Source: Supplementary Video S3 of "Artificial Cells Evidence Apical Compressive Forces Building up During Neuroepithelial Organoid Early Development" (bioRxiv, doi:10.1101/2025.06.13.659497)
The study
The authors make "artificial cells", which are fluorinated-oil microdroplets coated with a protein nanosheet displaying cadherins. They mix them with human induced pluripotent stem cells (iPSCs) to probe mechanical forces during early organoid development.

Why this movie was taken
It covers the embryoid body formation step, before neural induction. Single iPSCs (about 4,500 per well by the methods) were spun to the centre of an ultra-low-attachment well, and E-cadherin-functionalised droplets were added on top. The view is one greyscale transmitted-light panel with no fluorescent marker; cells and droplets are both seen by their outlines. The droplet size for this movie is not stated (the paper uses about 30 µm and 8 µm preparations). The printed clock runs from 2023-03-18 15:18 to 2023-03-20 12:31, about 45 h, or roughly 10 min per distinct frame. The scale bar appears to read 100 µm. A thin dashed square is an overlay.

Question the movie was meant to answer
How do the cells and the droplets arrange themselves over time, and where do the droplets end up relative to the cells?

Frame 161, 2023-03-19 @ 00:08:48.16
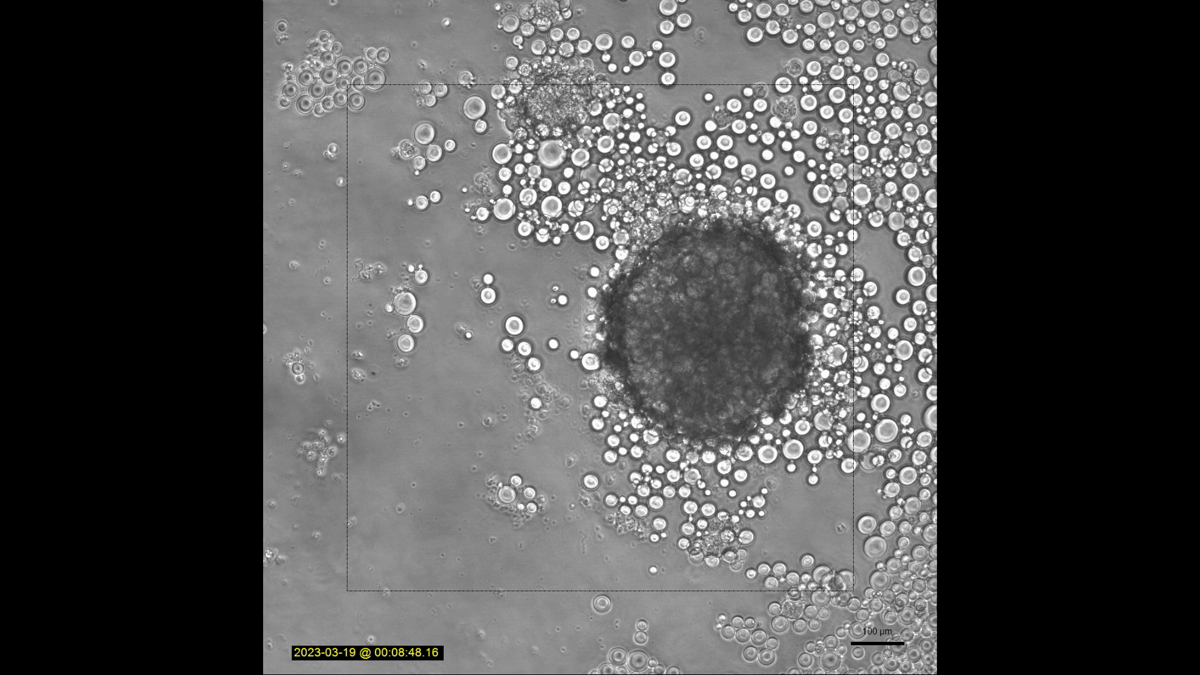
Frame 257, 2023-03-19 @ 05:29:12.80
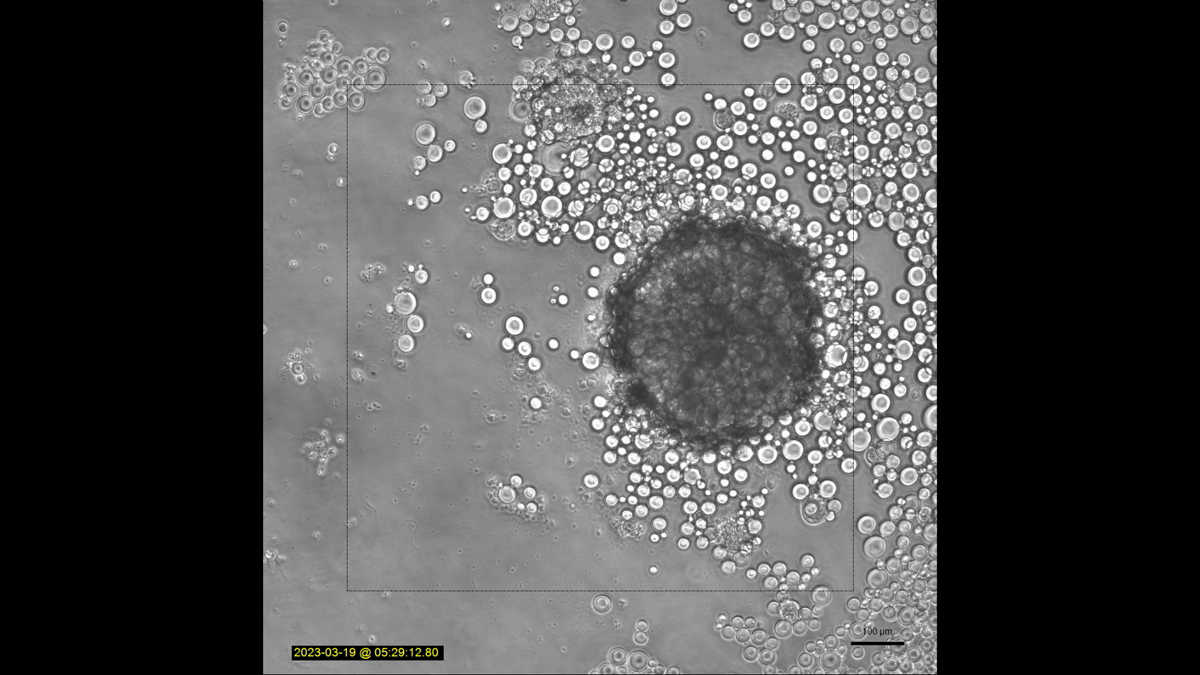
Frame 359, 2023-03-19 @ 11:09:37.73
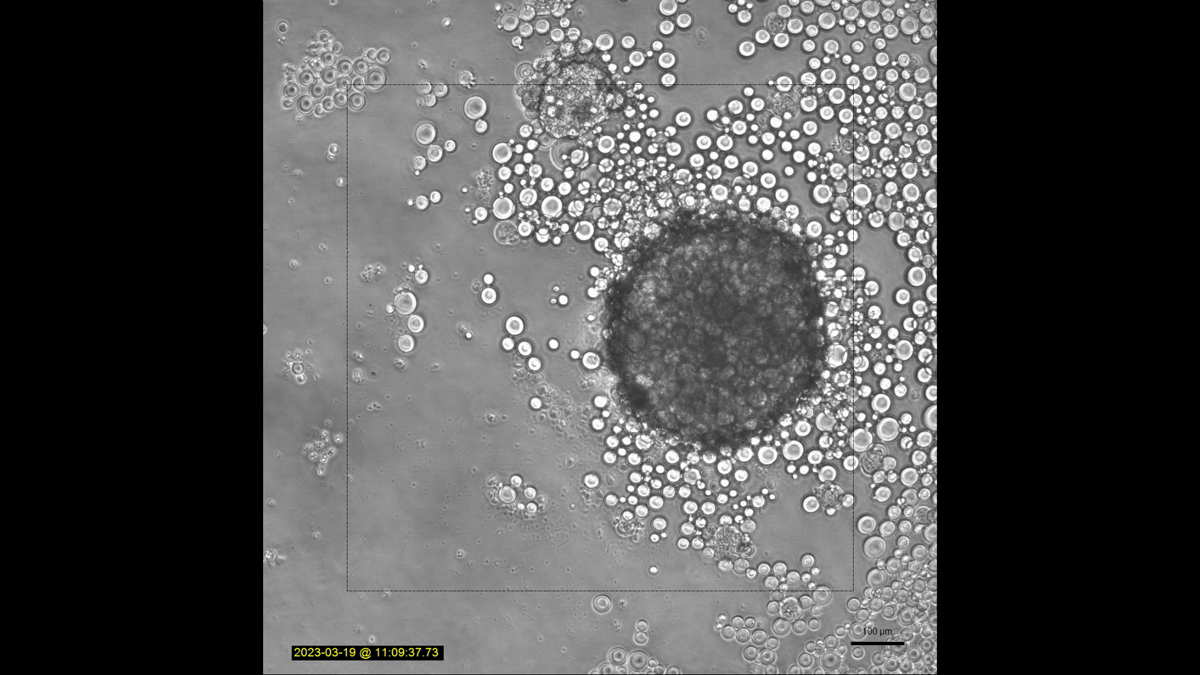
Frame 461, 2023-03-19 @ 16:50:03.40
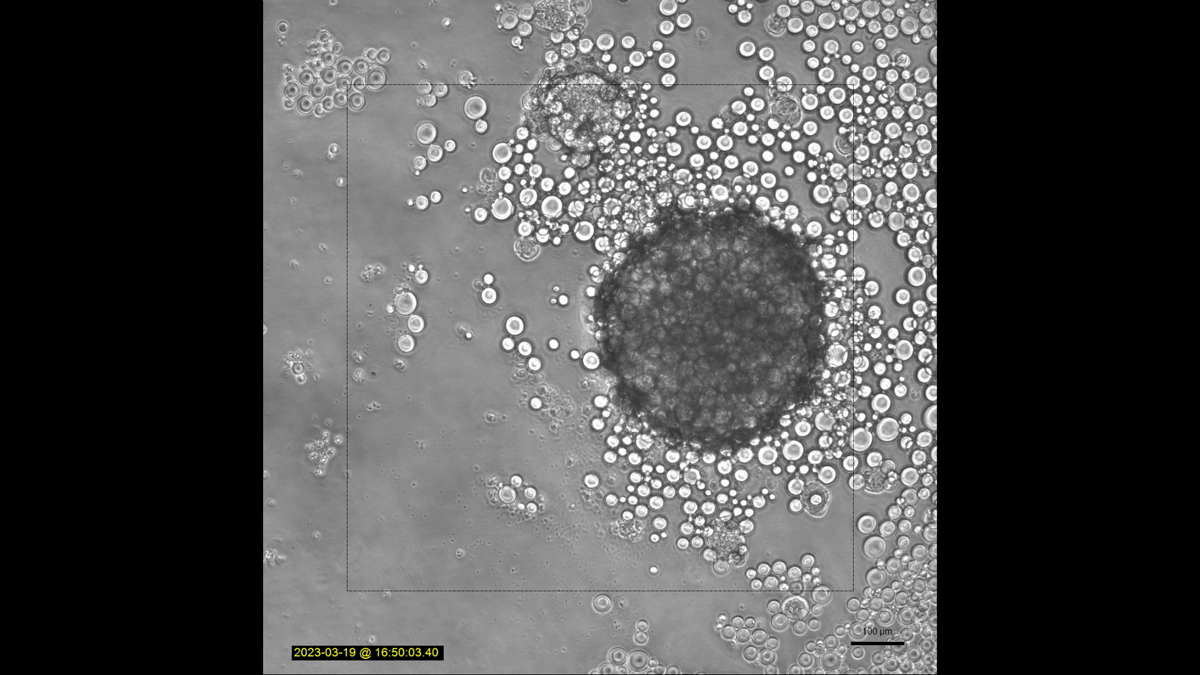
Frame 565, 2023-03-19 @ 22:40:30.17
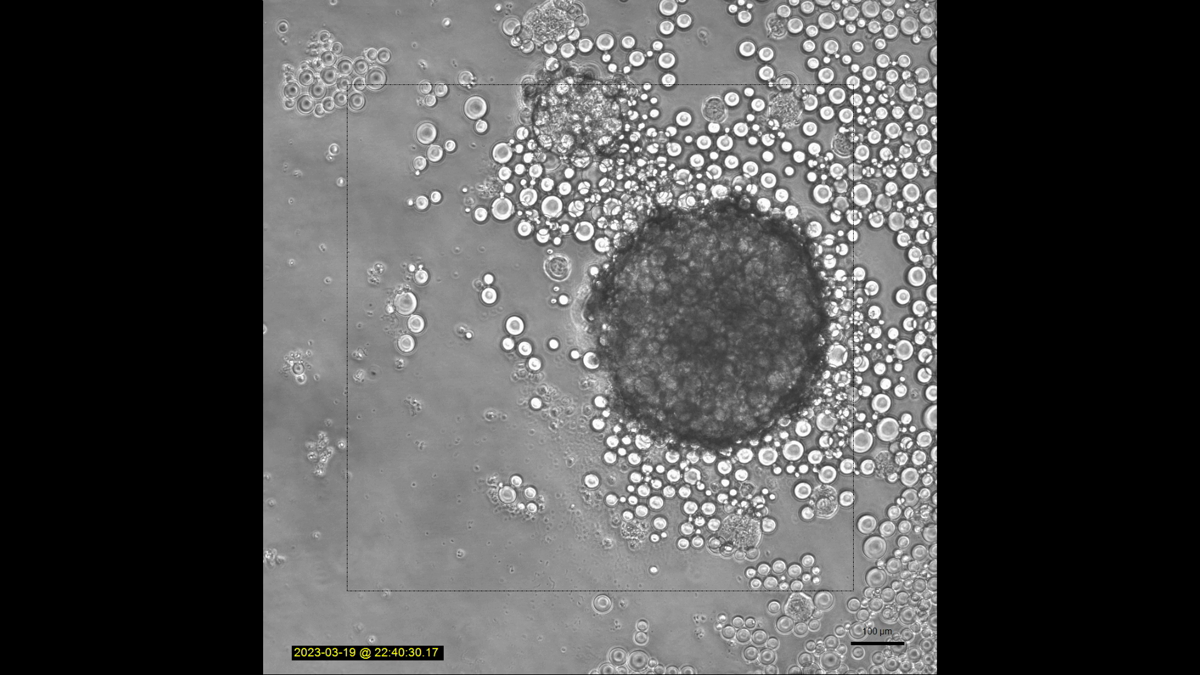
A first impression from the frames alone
Opposite arrangements in one well: the large body is rimmed by droplets while the small lobe forms a cell rim around droplets. The main body ends as a dense tissue with sharp droplets at and beyond its margin. The upper lobe broadens, and at about frames 720-769 shows a dense boundary enclosing a pale interior studded with droplet-like spheres. Same cells, same droplets and same medium appear to give inverse topologies. A likely variable is the local cell-to-droplet ratio: abundant cells contract past passive droplets, whereas scarce cells may spread over and wrap them. Droplet coating would then not be the only determinant of final position. Projection could mislead if the lobe simply sits on or under a droplet bed.

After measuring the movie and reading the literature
Both cell clumps show droplets within and outside
In one well, a large stem-cell ball and a small neighbouring clump look like opposites, but in both, droplet-like spheres appear within the outline and at the margin, so the contrast is probably that one is bigger and more opaque; which droplets are truly inside could not be tested.

The decisive test, optical sections of lobe and main body, cannot be run on this movie: there is one focal plane and no label. Everything here is one well with one main body and one lobe.

The claim is that the large body is edged by droplets while the lobe's cells form a rim round droplets. The lobe's look is real: by frames 721-813 it is about 200 um wide, with a dark margin and pale, sphere-studded interior. The contrast is not established. In 2 of 2 aggregates, spheres lie within the outline. Over ten late frames their projected density is 1.89 +/- 0.90 per 10^4 um2 in the lobe and 1.84 +/- 0.25 in the main body, the lobe being higher in 4 of 10; droplet-free organoids give 0-0.07. These frames re-image the same pair, and the lobe has only 1-7 hits each. The main body also has a paler zone inside a dark rim.

By eye, the lobe's free edge carries out-of-focus droplet-sized bodies. The filter does not confirm them (0 hits at threshold 0.5 in three frames), as expected for defocused spheres, so this is a visual reading. Two more results go against me: the lobe exceeds the main body's central 80 um (1.89 vs 1.05), and it is brighter than a comparable-chord ring of the main body (0.93 vs 0.71). It may be flattened, loose or partly hollow.

The lobe is not just a window on the bed: 4 h patch correlation is 0.14-0.18 in it and 0.98-1.00 in the bed. Droplets stuck to its faces and moving with it remain possible.

The proposed cause, cell-to-droplet ratio, is untested. Early counts are inconsistent: the lobe patch was poorer in 4 of 4 frames from 5 to 13, but equal or richer in 4 of 5 from 17 to 29 (4-9 hits, and opacity confounds). Three of three smaller clumps have no detected interior droplets; two have clear margin droplets (6 and 8 hits), one has a single hit. That runs against scarce cells wrapping droplets.

I infer that the two differ mainly in thickness and opacity (about 70%). A dark edge also occurs in both droplet-free movies, so it need not be a cell shell. The paper prints this movie in Fig 4A and reports E-cadherin droplets in both core and surface; Fig 6 does not address position by aggregate size. The nearest outside paper opened, PMC13248798, ties assembly kinetics and size to cell-to-microgel ratio. What is left as new is a comparison without a demonstrated difference.

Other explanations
(a) Real inversion set by cell-to-droplet ratio, about 10%. For: pale interior and dark boundary; at 17-29 the lobe patch density was equal or higher in 4 of 5 frames (2.28 vs 1.56 at 29). Against: at 5-13, before the split was complete, it was lower in 4 of 4 frames (1.30 vs 3.51 at frame 5; 1.63 vs 2.89 at 13), with 4-9 lobe hits in hand-drawn boxes, and the later main-body fall may be opacity. So the ratio is not measured reliably and gives the idea no clear support. In 3 of 3 still smaller clumps at 813 the filter found 0 interior hits; margin hits were 6, 8 and 1, so 2 of 3 are clearly droplet-edged and the third is weak. By eye their cores are granular cells. This speaks against 'few cells wrap droplets'. Margins may include bed droplets.
(b) Static bed seen through the lobe, about 5%. For: the bed abuts its lower side. Against: patch decorrelation and moving spheres. Droplets stuck to its upper or lower face and moving with it are NOT excluded and fit my reading as well.
(c) Flattened, loose or partly hollow lobe, or cyst, about 15%. For: too pale for its size. Against: granular interior, no smooth lumen seen.

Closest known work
Nearest opened: the source preprint 10.1101/2025.06.13.659497, same movie, reporting mixed core and surface droplets; left over is only the side-by-side comparison of lobe and main body, which finds no demonstrated inversion. PMC13248798 (opened, passages): cell and GelMA microgel spheroids; kinetics and terminal size tuned by microgel size and cell-to-microgel ratio; differs in solid microgels and other cells, and no inverse arrangements in the passages read. PMC5607343 (opened, passages): oil droplets as stress sensors injected in mesenchymal aggregates; not sorting by ratio. PMC6627619 (search result only): hydrogel beads embedded in spheroids. Six searches found no paper showing the inversion; that is not proof of absence.

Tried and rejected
Hough circles failed: as many in droplet-free S1 as in droplet tissue; discarded. The matched filter that replaced it has a bed positive and S1/S2 negatives, but those negatives are older, larger and darker, and the filter misses out-of-focus and overlapped droplets (0 hits on the lobe's free edge). Its absolute densities are therefore lower bounds. Lobe full-circle radial profiles were noisy; the upper-left sector was used. Single-sphere tracks are weak and only supplement patch correlation. 136 of 407 kept-frame pairs are duplicates.

